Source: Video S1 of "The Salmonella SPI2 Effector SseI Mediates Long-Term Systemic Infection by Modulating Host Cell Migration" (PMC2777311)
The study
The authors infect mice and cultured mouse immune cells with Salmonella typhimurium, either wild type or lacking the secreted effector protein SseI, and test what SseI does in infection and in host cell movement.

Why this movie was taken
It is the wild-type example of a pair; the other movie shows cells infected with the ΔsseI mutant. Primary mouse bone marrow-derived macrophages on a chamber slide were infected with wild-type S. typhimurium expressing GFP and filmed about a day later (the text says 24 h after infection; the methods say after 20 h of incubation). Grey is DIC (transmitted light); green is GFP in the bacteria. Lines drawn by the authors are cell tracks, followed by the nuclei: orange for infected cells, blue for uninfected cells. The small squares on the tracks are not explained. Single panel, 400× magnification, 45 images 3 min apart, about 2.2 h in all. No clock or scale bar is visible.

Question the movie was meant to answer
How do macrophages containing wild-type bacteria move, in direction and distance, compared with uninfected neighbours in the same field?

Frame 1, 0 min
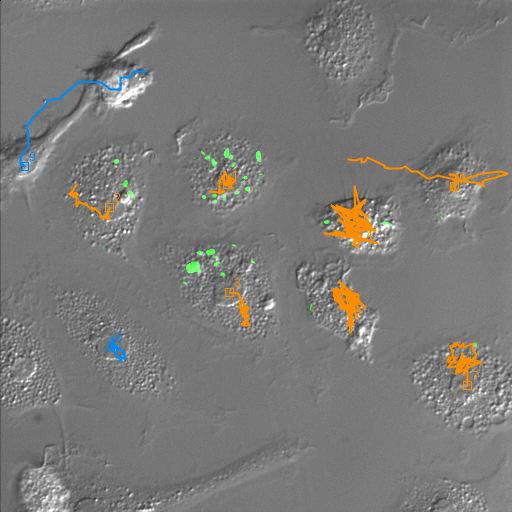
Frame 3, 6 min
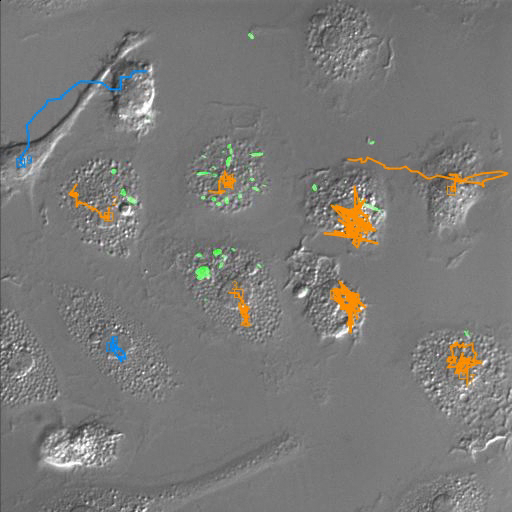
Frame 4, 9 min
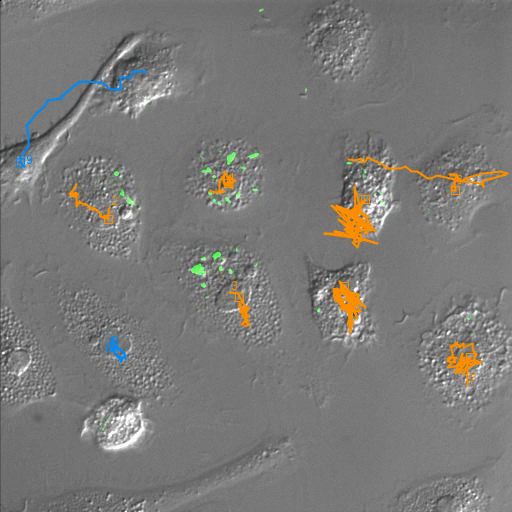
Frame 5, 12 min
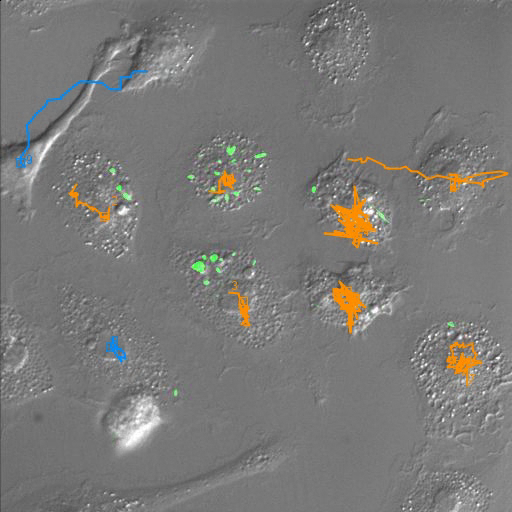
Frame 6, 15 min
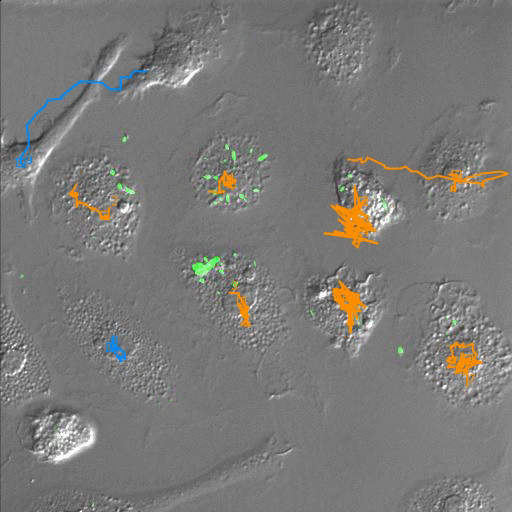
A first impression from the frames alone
The main uninfected traveller follows a neighbour's path. Seen: at 0 min the untracked ruffled neighbour sits near the far end of cell 9's later track, alongside a long process. The neighbour moves on by about 24 min and flattens, linked to cell 9's front region by a thin tether from about 45 to 69 min. Cell 9 ends in the area the neighbour had occupied. Its pause from about 63 to 93 min overlaps shortening and loss of the tether. Inference: its directed travel may involve contact following, pulling, guidance along a deposited trail or membrane remnant, or the neighbour's secreted cues. If so, the key uninfected example is a follower and not an isolated measure of intrinsic persistence. Timing coincidence in one cell cannot show cause.

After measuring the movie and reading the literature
Travelling macrophage later crosses a neighbour's vacated ground
In one uninfected macrophage the first run went roughly along its own long arm before it met its neighbour's trailing tail, and only later did it cross ground the neighbour had left; whether that contact steered, slowed or helped it cannot be told from this movie.

What cannot be answered comes first. No membrane was labelled, no tail was cut, and this movie has only two uninfected tracks. Whether contact guides cell 9 is untested. All that follows concerns one cell and one episode.

The scene described is partly there. At the start a ruffled, untracked cell sits where cell 9 will end, beside a long process. The neighbour walks away within about 25 min; the process stays, continuous with cell 9, and broadens into its leading sheet. It is best read as cell 9's own arm. The first run goes roughly along it and stays far from the neighbour's path: 77 pixels away at 48 min and 47 at 63 min. Cell 9 does not retrace the neighbour's route. Only its last 11 of 45 positions lie on ground the neighbour had covered, and about one in five random headings would overlap as much.

The tether is the neighbour's trailing tail. It is visible from 15 min, separated from cell 9 until about 45 min, apparently touched at about 48 to 54 min, and gone between 84 and 87 min.

Did it pull? The tracked cell ran at 2.35 px/min before contact and 2.33 after 96 min, so directed travel did not need the tail. But speed during contact is mixed: 2.63 px/min at 51 to 63 min, the fastest stretch, then zero. I had first averaged these and concluded that the cell was slowest while attached; that argument is withdrawn. The zero stretch comes from a marker placed identically in eleven frames. By eye the body stays put while the sheet advances, but image-based measures conflict and one failed on a still cell. The stall also outlasts the tail, and an earlier slow phase occurred without it. A turn from up-right to right falls in the contact period. Steering or obstruction by the tail therefore remains possible, as does a trail under the last leg.

In the mutant movie one infected cell clearly enters another's vacated ground (3 of 6 sampled positions); a second case is uncertain because the outlines merged. No chance test was run there.

The paper does not discuss contact in the passages found. Fig 4B shows the starting arrangement without comment. Fig 4A pools many cells, so this cell alone does not challenge its conclusion. Use of ground or tracks left by others is documented in other cell types, and macrophage strands are known. What is left is a caution: this example cell was not isolated, and its hand-placed track contains frozen stretches.

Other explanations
1. Pulling by the tail: about 0.06. For: fast movement at 51-63 min while in contact. Against: the first run came before contact, the last after loss. It is not excluded for 51-63 min.
2. Guidance by a deposited trail or remnant, last leg only: about 0.14. For: 11 of 11 last markers in the footprint; documented in other cells. Against: 0 of the first 34 markers in it, 21% of headings do as well, no remnant seen.
3. Contact steering, inhibition or obstruction by the tail: about 0.17. For: stall and turn within contact. Against: the stall began 9-15 min after first contact, outlasted the tail by 6-9 min, the front kept advancing, and a similar slow phase (0-21 min) occurred without the tail, although the process then touched the neighbour for about 12 min.
4. Secreted cue: about 0.03, untestable here; last heading is right while the neighbour lies above.
5. Hand-tracking: explains the exact zeros and perhaps part of the stall; overlaps with the others.

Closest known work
Nearest: PMC8257581 (passages read): MDCK, Caco2 and RPE1 cells leave long-lived footprints, and MDCK and Caco2 move more persistently on ground conditioned by earlier cells. Same: use of visited ground. Different: epithelial lines, conditioned substrates and controls.
PMC10431708 (passages read): cancer cells follow membrane tracks from fibroblasts' retraction fibres. Same: a tail left by another cell as possible cue. Different: labelled tracks, two cell types.
PMC5561213 (passages read): nanotubes between RAW/LR5 macrophages, by protrusion or cells moving apart. Same: macrophage strands. Different: strands above the substrate joining two cells.
Not opened, openings only: PMC4398973 (contact repulsion of fly hemocytes), PMC12264731 (persistent macrophages in confinement).
Left as new: only a possible macrophage instance, n = 1, unproven. No paper on macrophages following each other's tails turned up, in a limited search.

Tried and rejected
Withdrawn: my first conclusion that cell 9 was slowest while attached and so not towed. It averaged a fast stretch (51-63 min, 2.63 px/min) with a frozen marker (63-84 min), a check. Marker-free body motion: three methods disagreed and one failed its static-cell control. Drift by phase correlation unreliable. Texture segmentation merged cells, so the neighbour's path is partly hand-read and the S2 cell 3 footprint is contaminated. Automatic markers for other tracks gave duplicates. Kymograph: used for tail and contact timing only.

